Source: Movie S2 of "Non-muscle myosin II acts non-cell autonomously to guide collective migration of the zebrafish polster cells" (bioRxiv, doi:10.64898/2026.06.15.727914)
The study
The authors inhibit NMII in zebrafish embryos, genetically or with drugs, and examine the polster, a group of about two hundred anterior axial mesendoderm cells that migrates from the embryonic organizer towards the animal pole.

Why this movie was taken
Drugs allow NMII to be inhibited from just before gastrulation. Live Tg(-1.8gsc:GFP) embryos, dorsal views, four panels left to right: DMSO (solvent control), ML-7 (25 µM, myosin light chain kinase inhibitor), Y-27632 (20 µM, Rho kinase inhibitor, dissolved in water; no water control panel), blebbistatin (50 µM, NMII inhibitor). Green: gsc:GFP, marking the polster and also following axial mesoderm and some endoderm. Magenta: nuclei (H2B-mCherry). The white line marks the polster leading edge at 0 min. A later section shows cell trajectories; their colour code is not stated. Two-photon imaging every 2 min for 40 min from 60% epiboly. Animal pole probably up (not stated). Scale bar 30 µm.

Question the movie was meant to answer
How do the polster leading edge and its individual cells move in each drug condition compared with control?

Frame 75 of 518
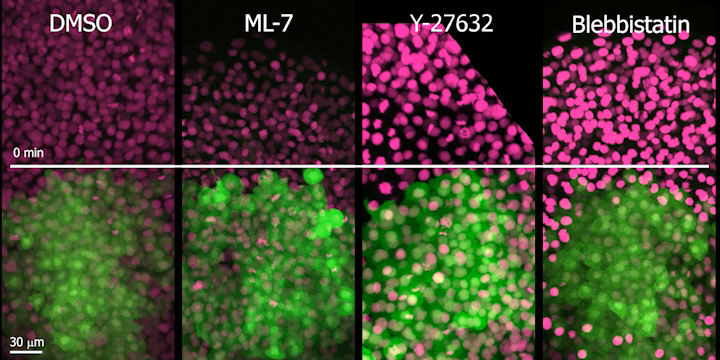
The polster is a cohesive group of mesendoderm cells that has left the organizer and is crawling toward the animal pole beneath the ectoderm. In earlier zebrafish work, its cells advanced with actin-rich protrusions, held together by E-cadherin, and were oriented partly by mechanical contact with the cells following behind. NMII could contribute by contracting the cortex, retracting cell rears or carrying tension between neighbours.

The drugs hit this motor at different levels. ML-7 and Y-27632 inhibit kinases that promote light-chain phosphorylation, while blebbistatin blocks the motor's ATPase cycle. Agreement among them would point to NMII rather than to one drug's side effects.

At 0 min, every embryo has a crowded gsc:GFP-positive group just behind the reference line, with GFP-negative nuclei, probably mostly ectodermal, ahead and around it. Treatment began before gastrulation, so this is not an undrugged baseline, yet gsc-expressing cells have still assembled into a polster. Its front is uneven, with rounded, strongly GFP-positive cells at the ML-7 margin and large rounded ones under Y-27632. Condensed chromosomes in the Y-27632 embryo, inside and ahead of the polster, show that cells still enter mitosis. GFP and H2B brightness differ between embryos and do not measure NMII activity. One frame cannot show speed or direction.

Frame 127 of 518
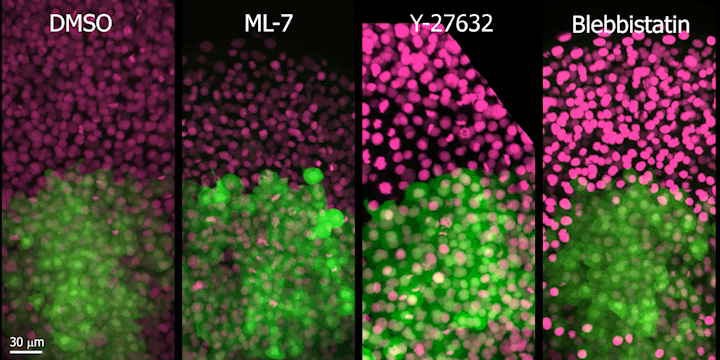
The polsters have not advanced over this interval: every nucleus and GFP-positive cell keeps its place in all four embryos, so this is still the 0 min state and says nothing yet about how NMII inhibition affects migration.

With the reference line gone, the control's front can be seen whole. One gsc:GFP-positive cell sends a thin process ahead of its body, between or beneath the GFP-negative cells, and a fainter one seems to leave the ML-7 front. These are probably the actin-rich protrusions that polster cells use to crawl. If the ML-7 process is real, front cells can still extend while the light-chain kinase is inhibited, which is plausible because actin polymerization, rather than NMII, usually pushes such protrusions out. A still cannot show whether they pull the cell forward.

Compact, bar-shaped chromatin in the control, probably metaphase plates seen edge-on, suggests that mitosis is also under way without drug.

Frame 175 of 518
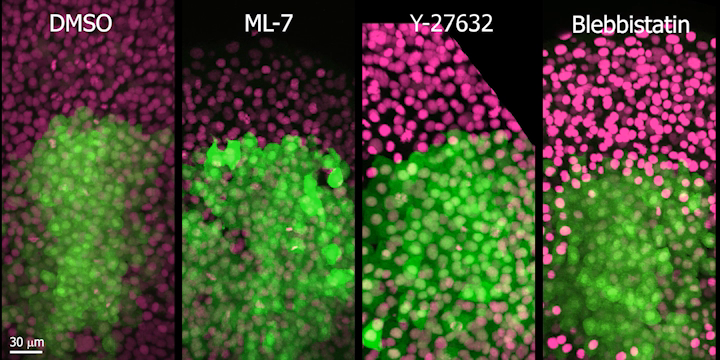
All four polsters are now migrating, but the inhibited ones gain less ground. The control front advances roughly 55 µm, the ML-7 and Y-27632 fronts about 30–35 µm, and the blebbistatin front 15–20 µm. The drugs share a direction of effect, which fits NMII contractility helping advance, perhaps through rear retraction or force transmission between neighbours. The deficit starts early: the control front moves from the first time point, whereas the ML-7 and blebbistatin fronts gain only 2–3 µm in roughly the first 6 min and then pick up. One embryo per condition cannot rank their potency, and shifts of the whole embryo could contribute.

Each group stays largely cohesive. The control polster also narrows behind its head as it lengthens, probably by convergence toward the midline, whereas the treated groups stay broad, as they already were at 0 min.

ML-7 front cells repeatedly extend and remodel spiky processes, supporting the earlier guess that they can still protrude. Brightly labelled cells on this polster's flank change shape and shift relative to neighbours, and one ends up rounded beside a gap.

Paired chromatin plates under Y-27632 look like anaphase, so chromosome segregation apparently continues; cytokinesis, the NMII-dependent step, cannot be judged without a membrane marker.

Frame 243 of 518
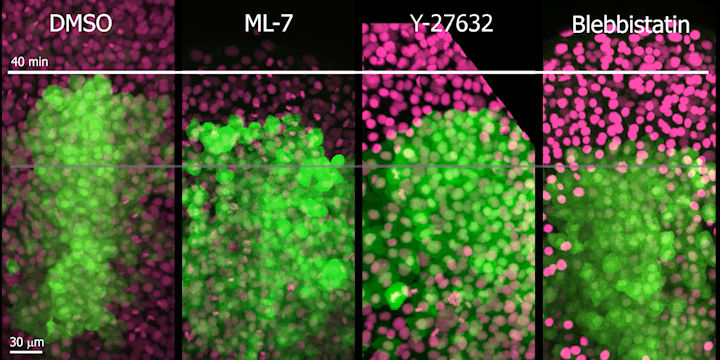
By 40 min the control polster has pulled clearly ahead, about 85–90 µm from its start or roughly 2 µm/min, close to the 2.3 µm/min reported for control prechordal plate fronts (PMC4339552). The ML-7 and Y-27632 fronts cover about 50–57 µm and the blebbistatin front about 30 µm. All four fronts keep advancing until the movie holds on this final time point, so inhibition slows migration without stopping it. Actin-driven crawling probably persists while NMII-dependent rear retraction or force transmission is weakened. Drift of the embryo does not explain the blebbistatin deficit, because the ectodermal nuclei ahead shift by no more than about 2 µm along the axis in both the control and the blebbistatin embryo; they move about 10 µm back under ML-7 and about 12 µm forward under Y-27632.

The control's front gains ground while its GFP-positive rear stays nearly in place, and a narrower waist forms behind the broad head. This axial lengthening probably combines polster advance with convergence of the following mesoderm.

The rounded cell on the ML-7 flank briefly extends a process, rounds up again, and ends against the group as the gap closes, so it was not permanently lost. Under Y-27632, a large gsc:GFP-positive cell condenses its chromosomes and aligns them into a metaphase-like plate, so Rho-kinase inhibition leaves mitotic entry and chromosome alignment possible.

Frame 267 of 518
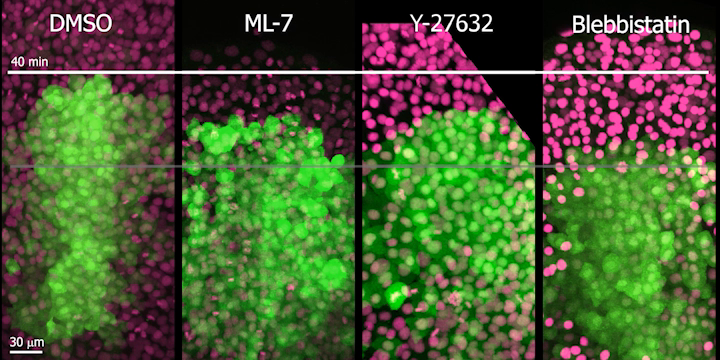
The polsters do not move over this interval: every nucleus and GFP-positive cell keeps its place in all four embryos, so this is still the 40 min state and not a migration arrest.

The two reference lines, one at the starting front and one at the control's final front, set out the net result. The control polster has covered the full gap of nearly 90 µm, the ML-7 and Y-27632 groups about 60% of it, and the blebbistatin group about a third.

Front position alone cannot say why the inhibited groups lag. Their cells might crawl more slowly, or move about as fast but along less directed, poorly coordinated paths, as could happen if weaker NMII contractility disturbed polarity or the passing of force between neighbours. Following individual cells would help separate these possibilities.

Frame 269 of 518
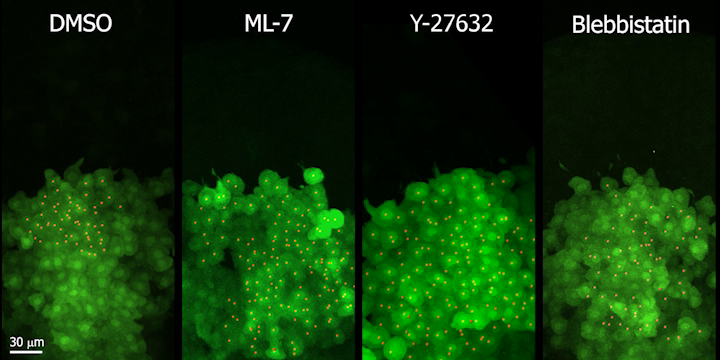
The polsters have not retreated: all four groups are back at their starting outlines, so the movie is replaying from about 0 min, this time to follow individual cells. Small marks sit on many gsc:GFP-positive cells, but no paths exist yet, so nothing can be read about speed or persistence.

With the nuclear signal removed, front cells show thin or pointed processes in the control, ML-7 and Y-27632 embryos, and slender GFP-positive slivers lie ahead of the blebbistatin group. These slivers are probably protrusions whose thin connections are too faint to see, though cell fragments are possible. This extends the earlier ML-7 observation and suggests that actin-driven extension survives at all three levels of NMII inhibition. It says nothing about whether protrusions are well oriented or productive.

Marked control cells occupy only the front 70 µm or so, whereas marks in the treated groups reach much farther back. Later comparisons may therefore mix polster cells with different proportions of following mesoderm.

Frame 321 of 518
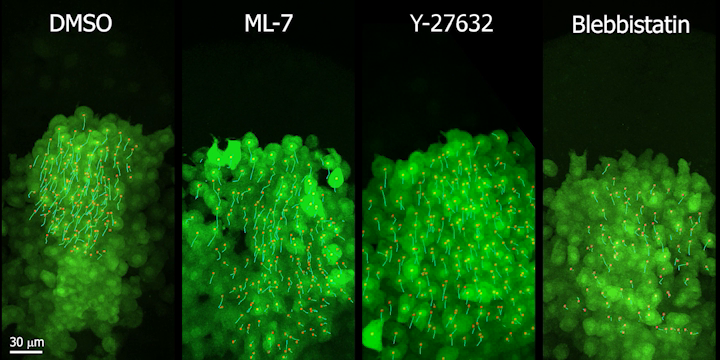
Individual cells now show why the inhibited polsters lag: they cover less ground. Control cells move as a coordinated stream, with long, nearly parallel paths toward the animal pole, those on one flank leaning toward the midline as the group narrows. Over the last 10 min or so a typical control cell gains about 22 µm, against roughly 17 µm under Y-27632, 14 µm under ML-7 and 10 µm under blebbistatin.

Heading suffers less than distance. Nearly all control cells travel within 45° of the animal pole direction, and over 80% of the treated cells that could be followed do too. ML-7 cells farther back follow short, mixed paths. Blebbistatin paths are the shortest, but most still point animalward, with sideways ones mainly on one flank and at the rear.

Reduced NMII activity thus seems mainly to slow individual cells, with a smaller loss of alignment. Poor rear retraction could slow crawling, and weaker tension between neighbours could blur the directional cue, but these paths cannot separate the two. Angles are also noisier when cells barely move, and the visible tails appear to cover only recent movement. The rear cells tracked in treated embryos may be following mesoderm, so front cells offer the fairer comparison, and even there the control paths are longer.

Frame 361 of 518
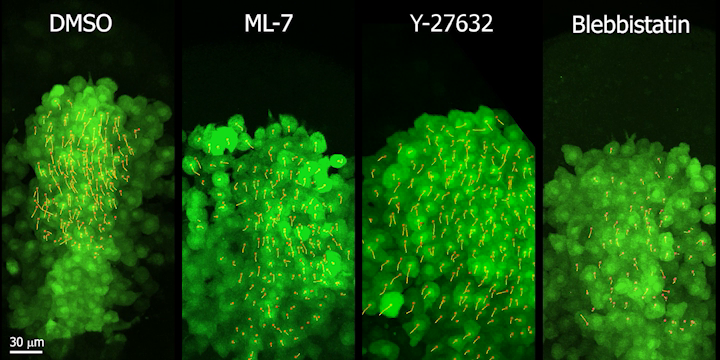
The control polster keeps moving as a coherent stream, gaining about 30 µm over this interval, while the ML-7 and Y-27632 groups gain roughly 20 µm and the blebbistatin group about 12 µm. Control neighbours change heading together, losing their earlier shared tilt, with some now leaning slightly toward the opposite flank, and the waist behind them sharpens. This could reflect shared guidance plus convergence, though whole-embryo drift might also tilt every path.

Y-27632 cells stay well aligned despite their shorter paths, apart from some sideways moves near the front. This suggests that speed can fall without a comparable loss of direction. ML-7 paths remain the most mixed, especially behind the front. Blebbistatin paths stay the shortest; in the core most point animalward, while those on one flank and at the rear are scattered, and one rear-flank cell moves backward.

Blebbistatin front cells still extend processes, and some briefly stand ahead before the rest of the group draws level. Protrusion therefore persists while the front advances at less than half the control's rate, as expected if rear retraction or traction is weak.

Tail length and colour change together in all embryos, so these changes probably reflect the display and elapsed time, not synchronized pauses.

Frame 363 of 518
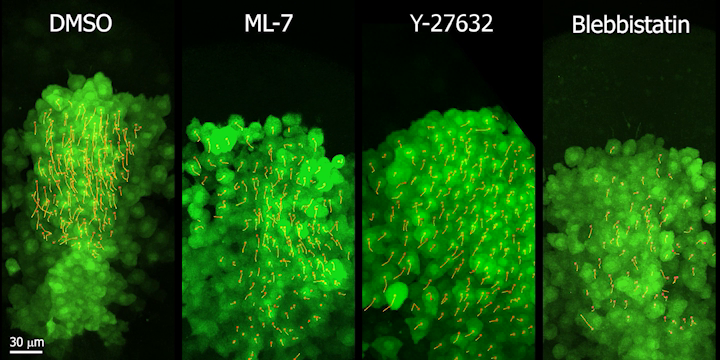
The control polster takes one more short step forward, and front cells in the control and blebbistatin embryos remodel their processes. The interval holds a single time step of about 2 min. The control's front cell bodies gain only a few µm, and their neighbours keep long, nearly parallel paths. The ML-7, Y-27632 and blebbistatin fronts gain almost nothing that can be resolved, which is expected for slower groups over so short a time.

At the blebbistatin front, short pointed processes give way to fine GFP-positive threads reaching roughly 15 µm ahead, while the cell bodies stay in line. This supports reading the earlier slivers as thin protrusions, though their bases are too faint to trace. Control front cells lose one thin process and show another on a different cell, so changing protrusions are not peculiar to inhibited cells. Actin-driven extension probably continues under direct motor block, but one step cannot show whether the bodies fail to follow.

A spike at the ML-7 front disappears and its cells look rounder, so some protrusions there may still retract, unless this one left the imaged depth. Over so few minutes, small differences in path length say little about speed.

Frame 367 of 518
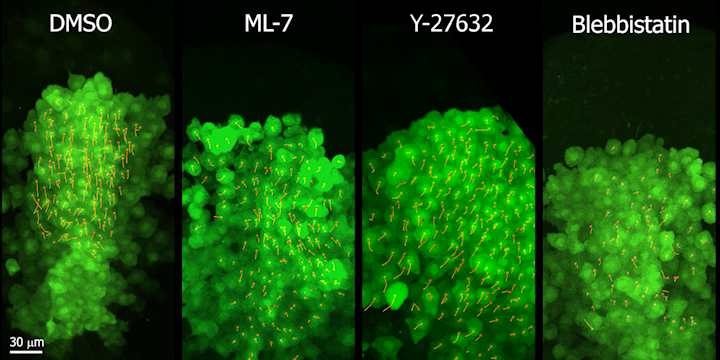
No polster advances visibly over this interval. The control's front cells, its waist and the tracked cell positions stay in place, as do the ML-7, Y-27632 and blebbistatin groups, so this is probably the replay's final time point being held, not a simultaneous arrest of migration.

Many control tails shorten while the tracked cells at their tips stay put, most of the loss coming early in the interval. The shortening therefore comes from how the display drops older positions, and does not mean the cells slowed. It also makes the remaining tails a poor measure of the speed difference between control and inhibited cells, which rests better on the earlier front displacement.

The remaining paths still show control cells in the core heading together toward the animal pole, with more oblique paths at the rear flank and waist, possibly reflecting convergence. The fine threads ahead of the blebbistatin front do not change, so they add no evidence about whether protrusions retract or pull.

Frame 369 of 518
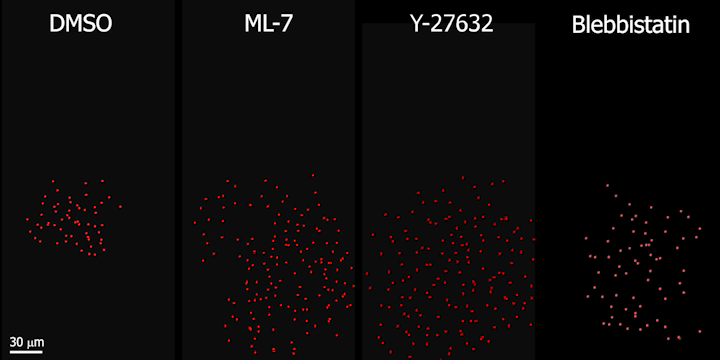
The polsters have not fallen back: the tracked cells have returned to their starting positions as the replay restarts at about 0 min, now without the GFP signal. The marks hold still in all four embryos, so no paths exist yet and nothing new can be read about how NMII inhibition affects speed or direction.

At this starting point the tracked control cells form a compact patch only about 65 µm deep, whereas at the end of the previous pass they spanned roughly twice that along the axis. Part of this could be real lengthening of the migrating group, but cells that joined the tracking later would look the same. Tracked cells in the treated embryos extend 130 µm or more behind the front, supporting the earlier caution that they probably include following mesoderm. Without GFP, cell identity and protrusions cannot be judged here, so the fairest coming comparison is again between front cells.

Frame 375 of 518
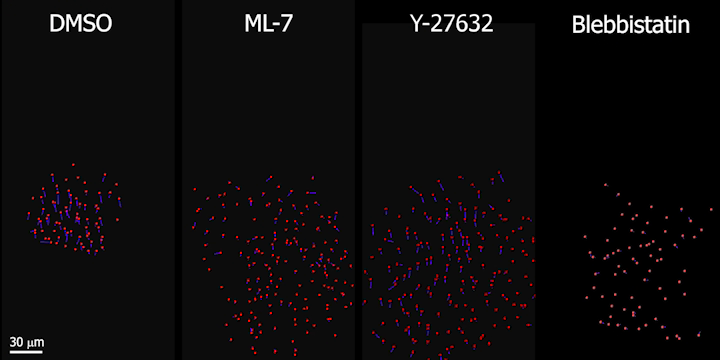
The control polster sets off again as a coordinated stream. Most of its tracked cells lay down short, nearly parallel paths toward the animal pole, typically 5–6 µm long in this single time step of about 2 min. Under Y-27632, many core paths are also aligned but shorter, near 4 µm, while some near the front lean to one side, so these cells can crawl directionally with Rho kinase inhibited, at least briefly. ML-7 paths are shorter still, about 2–3 µm, and more mixed, and blebbistatin cells barely move. This fits the weaker migration seen with direct motor block, but one step is too short to rank speeds.

One control cell at the rear flank makes a straight sideways jump of about 10 µm, unlike its neighbours, and an ML-7 flank cell makes a shorter one. Convergence is possible, but a tracking link between two nuclei is more likely for the control jump.

Several control marks, including the most advanced, have no path and seem newly tracked. Added cells therefore explain part of the patch's apparent growth, so its foremost mark overstates the advance.

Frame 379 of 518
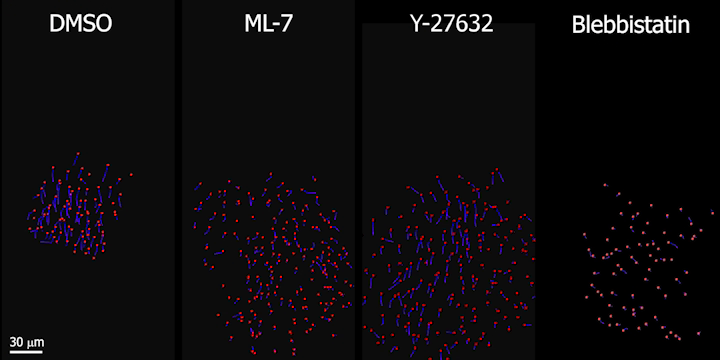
The control polster keeps its shared course: paths lengthen in parallel toward the animal pole, most cells gaining another 5–6 µm in one more time step. The foremost mark, which had no path before, now advances about 10 µm in the same direction as the others, so it behaves like a moving front cell, though a fast one. Another mark appears without a path on one flank, so the patch's outline still partly reflects new tracking.

The control cell that jumped sideways appears to turn and move forward with its neighbours. A lone jump followed by normal travel fits a tracking error, though a cell slipping inward and joining the stream remains possible.

ML-7 flank cells move obliquely toward the midline and animal pole, some about 7 µm, so convergence probably persists; other paths are mixed, and at least one flank cell moves backward. Y-27632 core cells stay fairly well aligned, while their neighbours at the front and flanks move in more varied directions. Most blebbistatin cells barely move, about 2 µm at most in a typical step and no more than the tracking noise, and the few visible paths point in different directions. Direct motor block thus shortens displacement here; steps this small say little about alignment.

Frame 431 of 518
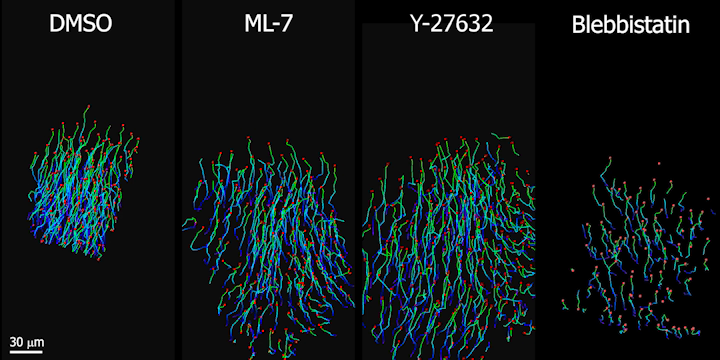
Cells in all four embryos now settle into sustained animalward migration, and NMII inhibition appears to cost them distance more than heading. The foremost tracked control cell gains about 43 µm in roughly 20 min, front cells under ML-7 and Y-27632 about 30–36 µm, and the leading blebbistatin cell about 24 µm. Neighbouring control paths run side by side and bend together, probably through shared guidance or mechanical coupling, with whole-embryo drift as a likely contributor, since the ectodermal nuclei ahead also shifted sideways in the first pass.

ML-7 flank cells slant toward the midline while core cells head forward, so convergence continues with the kinase inhibited. Y-27632 cells stay aligned, except a few near one front corner that veer sideways.

Blebbistatin cells hardly move at first, then many front and core cells lay down roughly parallel animalward paths; rear cells stay short and mixed. This fits weaker traction or rear retraction with directional cues partly preserved. Passive carriage by surrounding tissue could also align slow cells, but the ectoderm ahead made no animalward shift in the first pass, which makes carriage by that layer unlikely.

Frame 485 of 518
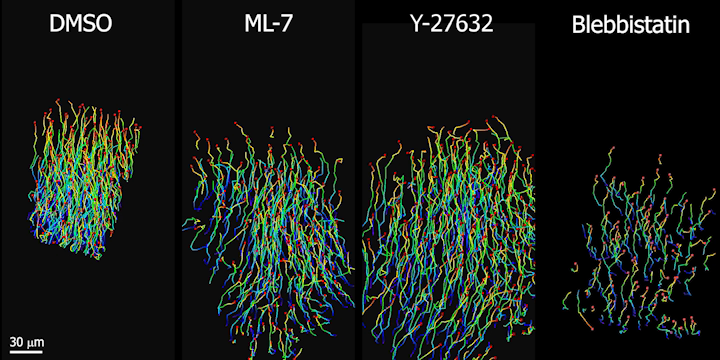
The control polster finishes its run as a coherent stream, its front cells gaining roughly 17–25 µm before the replay holds on its last time point. Front cells under ML-7 and Y-27632 gain about 13–18 µm and blebbistatin's leading cell about 10 µm, so the deficit persists to the end. The control's foremost path stops growing and its mark disappears while neighbours draw level, so its track was lost and the cell need not have paused; the broad front is the better measure.

Control paths that had leaned toward one flank straighten together, suggesting shared guidance, coupling or drift. Several ML-7 front-flank cells now veer outward, so convergence does not hold for every cell. Some Y-27632 front cells run obliquely or sideways along the margin; a few do so gradually, perhaps because leader polarity weakens, but at least one straight sideways segment of about 10 µm is laid down in a single step and may be a wrong link. Most blebbistatin core paths remain short but animalward, supporting slowed movement with heading partly kept. One rear-flank blebbistatin cell instead moves backward and inward, about 6 µm per step for three successive steps. That steady course suggests a real cell moving against the group, possibly one of the gsc:GFP-positive endodermal cells, which wander over the yolk surface in other work (PMC4339552).

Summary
The polster is a cohesive group of mesendoderm cells that crawls toward the animal pole. Earlier work attributes this crawling to actin-rich protrusions, cell adhesion and contact with following cells. NMII could add rear retraction or tension between neighbours. At 0 min, all four embryos had a polster, despite drug treatment from before gastrulation. Over 40 min the control front advanced about 85–90 µm, roughly 2 µm/min, while its group narrowed behind the head and a waist formed. The ML-7 and Y-27632 fronts advanced about 50–57 µm and the blebbistatin front about 30 µm. This order was already present partway through, and no front stopped before 40 min. The replays of the same 40 min showed control cells moving as a parallel stream. Treated cells took shorter paths, most still animalward, with rear and flank paths under ML-7 and blebbistatin the least regular. Protrusions persisted in inhibited embryos, so actin-driven extension probably continued while conversion into cell advance weakened.

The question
All three drugs slow the leading edge and the individual cells, blebbistatin most. The front result is clear for these embryos (frames 75 and 267). For individual cells, a typical control cell gains about 22 µm in roughly 10 min in mid-movie, against about 17 µm under Y-27632, 14 µm under ML-7 and 10 µm under blebbistatin (frame 321). Over 80% of the treated cells followed then still head within 45° of the animal pole, against nearly all control cells, so lost distance is better supported here than lost direction. In the companion movie S1, DN-MLCK cells take visibly more mixed paths than controls, so direction may suffer more under other inhibition. One embryo per drug, unequal tracked regions, tracking errors and no water control for Y-27632 prevent ranking potency or assigning the defect to polster cells alone. Axial drift is small in the control and blebbistatin embryos, judged by the ectodermal nuclei ahead, but about 10 µm in the ML-7 and Y-27632 embryos, in opposite directions.

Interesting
1. Blebbistatin front cells still put out thin processes about 15 µm ahead, yet their front advances at about a third of the control's rate (frames 269, 363 and 267). Extension may be poorly converted into traction or rear retraction. Confidence is moderate that they protrude and low on the cause, as the process bases are faint and control cells form similar processes. Mosaic membrane and F-actin labels, with rear-retraction measurements, would test it.

2. The control polster narrows and gains a waist, while treated groups stay broad (frame 267). NMII may support convergence. Slower advance alone is an incomplete explanation, because after about 50 µm of front advance the control is already narrower than the ML-7 and Y-27632 groups. The treated groups were also broader at 0 min and nearly fill the imaged field, so confidence is moderate. Wider fields from before treatment, and transplanting NMII-inhibited polster cells into untreated hosts, would help.

3. The ML-7 and blebbistatin fronts barely move in roughly the first 6 min and then pick up, whereas the control front moves at once (frames 127–175). Recovery from mounting, changing drug activity or a slow build-up of traction could each cause this. Blebbistatin is inactivated by blue light in other settings (PMC4886532), but nothing here shows that. Confidence is low with one embryo each. Imaging from earlier, with several embryos and a light-stable inhibitor, would test it.

